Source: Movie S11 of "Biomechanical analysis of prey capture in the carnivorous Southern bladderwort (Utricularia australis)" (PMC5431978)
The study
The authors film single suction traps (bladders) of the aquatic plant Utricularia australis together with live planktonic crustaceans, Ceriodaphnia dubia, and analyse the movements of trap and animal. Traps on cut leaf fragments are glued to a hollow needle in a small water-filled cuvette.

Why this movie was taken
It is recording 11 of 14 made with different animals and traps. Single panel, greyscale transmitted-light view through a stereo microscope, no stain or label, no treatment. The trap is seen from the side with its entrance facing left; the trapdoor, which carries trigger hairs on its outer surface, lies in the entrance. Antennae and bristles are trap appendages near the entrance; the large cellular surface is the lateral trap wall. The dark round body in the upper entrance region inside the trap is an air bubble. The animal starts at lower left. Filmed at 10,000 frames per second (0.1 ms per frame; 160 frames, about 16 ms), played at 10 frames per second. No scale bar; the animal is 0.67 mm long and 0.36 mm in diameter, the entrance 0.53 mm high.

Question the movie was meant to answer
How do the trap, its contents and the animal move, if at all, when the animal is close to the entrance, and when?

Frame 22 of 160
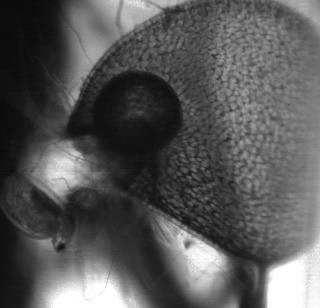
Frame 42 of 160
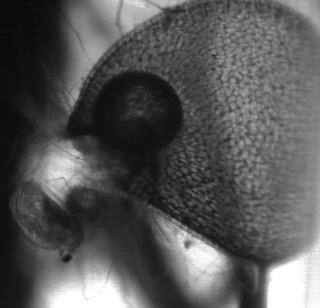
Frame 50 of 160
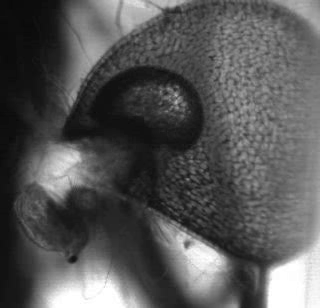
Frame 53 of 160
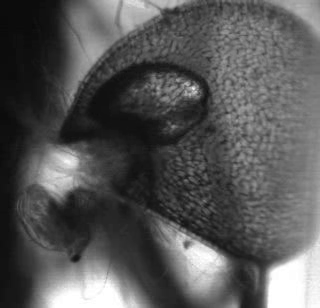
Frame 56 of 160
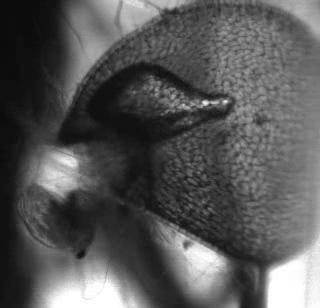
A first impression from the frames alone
A slow door precursor may begin before the visible hair bending, so cause and effect are not fully settled. The summary gives limb contact as the probable trigger, 0.2-0.3 ms before the abrupt door change. Yet the bubble's inner edge creeps inward from about 3.5 ms. In the close-ups the hazy zone behind the bright opening also seems to reach slightly deeper by frames 37-42, while the upper bulge is still present. In the same period the animal's heading turns toward the trap. Two readings fit. An earlier, unseen touch may have started a slow inversion of the door that ran away after about 1 ms. Alternatively the door began to give way by itself, and slight inward motion of door and water helped draw the limb across. In other work on the genus, door curvature inverts before the door swings open, and traps can also fire spontaneously. The shift is about a pixel, so this is inference from weak evidence.

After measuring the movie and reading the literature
Bladderwort door creeps inward before it opens
In six of six filmed captures a bladderwort trapdoor began to give way slowly before it sprang open, which largely matches a door-buckling phase the authors had already timed; whether the animal's touch started it could not be seen directly.

The first reader suspected that the trapdoor starts to give way before the limb visibly bends anything, and so doubted whether touch is the cause. The early movement is real. In S11 the inner bubble edge is still until frame 34 (noise 0.02 px), then moves 0.11 px by 36, 0.35 by 42 and 1.4 by 48. The door zone brightens with it, while wall and stem are still at onset. Earlier compression keyframes give no such step. Onset is about 3.4-3.5 ms, some 0.3 ms before the straight limb crosses the bright opening.

Cause was not tested: hair contact is not resolved, and there is no prey-free firing to compare. What is seen is an order. A small dark spot on the door zone appears at frame 33, 0.2-0.3 ms before the bulk motion. It may be an antenna, a trigger hair or the door itself. By eye a spot also comes first in S13 and S14, making 3 of 6 events from two traps; in S10 spot and bubble step appear together. This favours a touch starting a local inversion (about 75%) over a door failing by itself (about 15%), which is known in the genus and not excluded.

A slow ramp before opening occurs in 6 of 6 events examined, from four traps, weakest in S1. The paper largely covers it: touch then snap-buckling in each event, antennae touching in this one, buckling lasting 2.0 ms (Fig. S9). With opening at about 48-49 that phase starts near 28-29, so the 'precursor' lies inside it. The authors also note that inversion was slow here, naming bubbles or weak suction.

The fit is not exact. I see nothing at frames 28-29. My ramps agree with the published times in S4 and S10 but are shorter in S11, S13, S14 and S1, and prey timing in S4 and S10 would place the authors' trigger 6-7 frames before my onset. The alignment is therefore good to about 0.7 ms.

The time course within buckling is not in the papers I read. In S4 and S10, one trap with a bubble, the bubble edge steps, nearly rests for 1.5-2.3 ms, and then runs away. S13 and S14, without such a bubble, ramp smoothly, so a bubble effect is as likely as a property of the door. Overall this is a confirmed measurement of a phase already reported. A front view resolving hair contact would settle the cause.

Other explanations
1. Door began to give way by itself and drew the limb in: about 15%. For: spontaneous firing is known in the genus, and the visible limb crosses only after the door moves. Against: a local change comes first in 3 of 6 events; an animal is close in all 6, though movies were chosen for captures so this is weak; authors state touch preceded buckling in each event. Not excluded; needs a front view or prey-free firing.
2. Drift, keyframe or brightness artefact: about 2%. Control areas are near zero at onset, earlier keyframes give no step.
3. Animal pushes the whole trap or water rather than buckling the door: about 5%. Against: at 36 wall and stem are still. For: small rim and wall motion from 37.
4. Bubble or weak suction slows inversion: an addition, proposed by the authors. S13 and S14 ramp without such a bubble, so a bubble is not required for a ramp; their ramps are shorter than in S4 and S10, which leaves a slowing effect possible.

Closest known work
PMC5431978 (opened, source) is nearest: same movie and phase, with its duration and slow inversion discussed; it lacks the course within the phase.
PMC4717191 (opened by keyword, review): door buckles after triggering or spontaneously, then swings open; no sub-phase kinetics of U. australis in the passages read.
PMC5608911 (opened by keyword): times 'initial trapdoor movement after triggering' before opening, e.g. U. gibba 4-10 ms; other species.
PMC3103537 (opened by keyword): spontaneous firing as buckling at critical pressure; no prey or sub-millisecond ramp in the passages read.
Vincent et al. 2011 on U. inflata mechanics was seen only as cited.
Left as possibly new: the local start and the stepped course within buckling.

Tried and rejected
Whole-patch phase correlation was locked on static texture and replaced by gradient least squares. Squared-gradient bubble edge was noisier (about 0.2 px). Kymographs show the onset but not the limb. Tail tracking locked on static texture after frame 68, so the authors' time zero was placed from phase lengths and not from prey speed. Frame-difference activity was too coarse for onset. A general two-step buckling claim was dropped: S13 and S14 ramp smoothly.

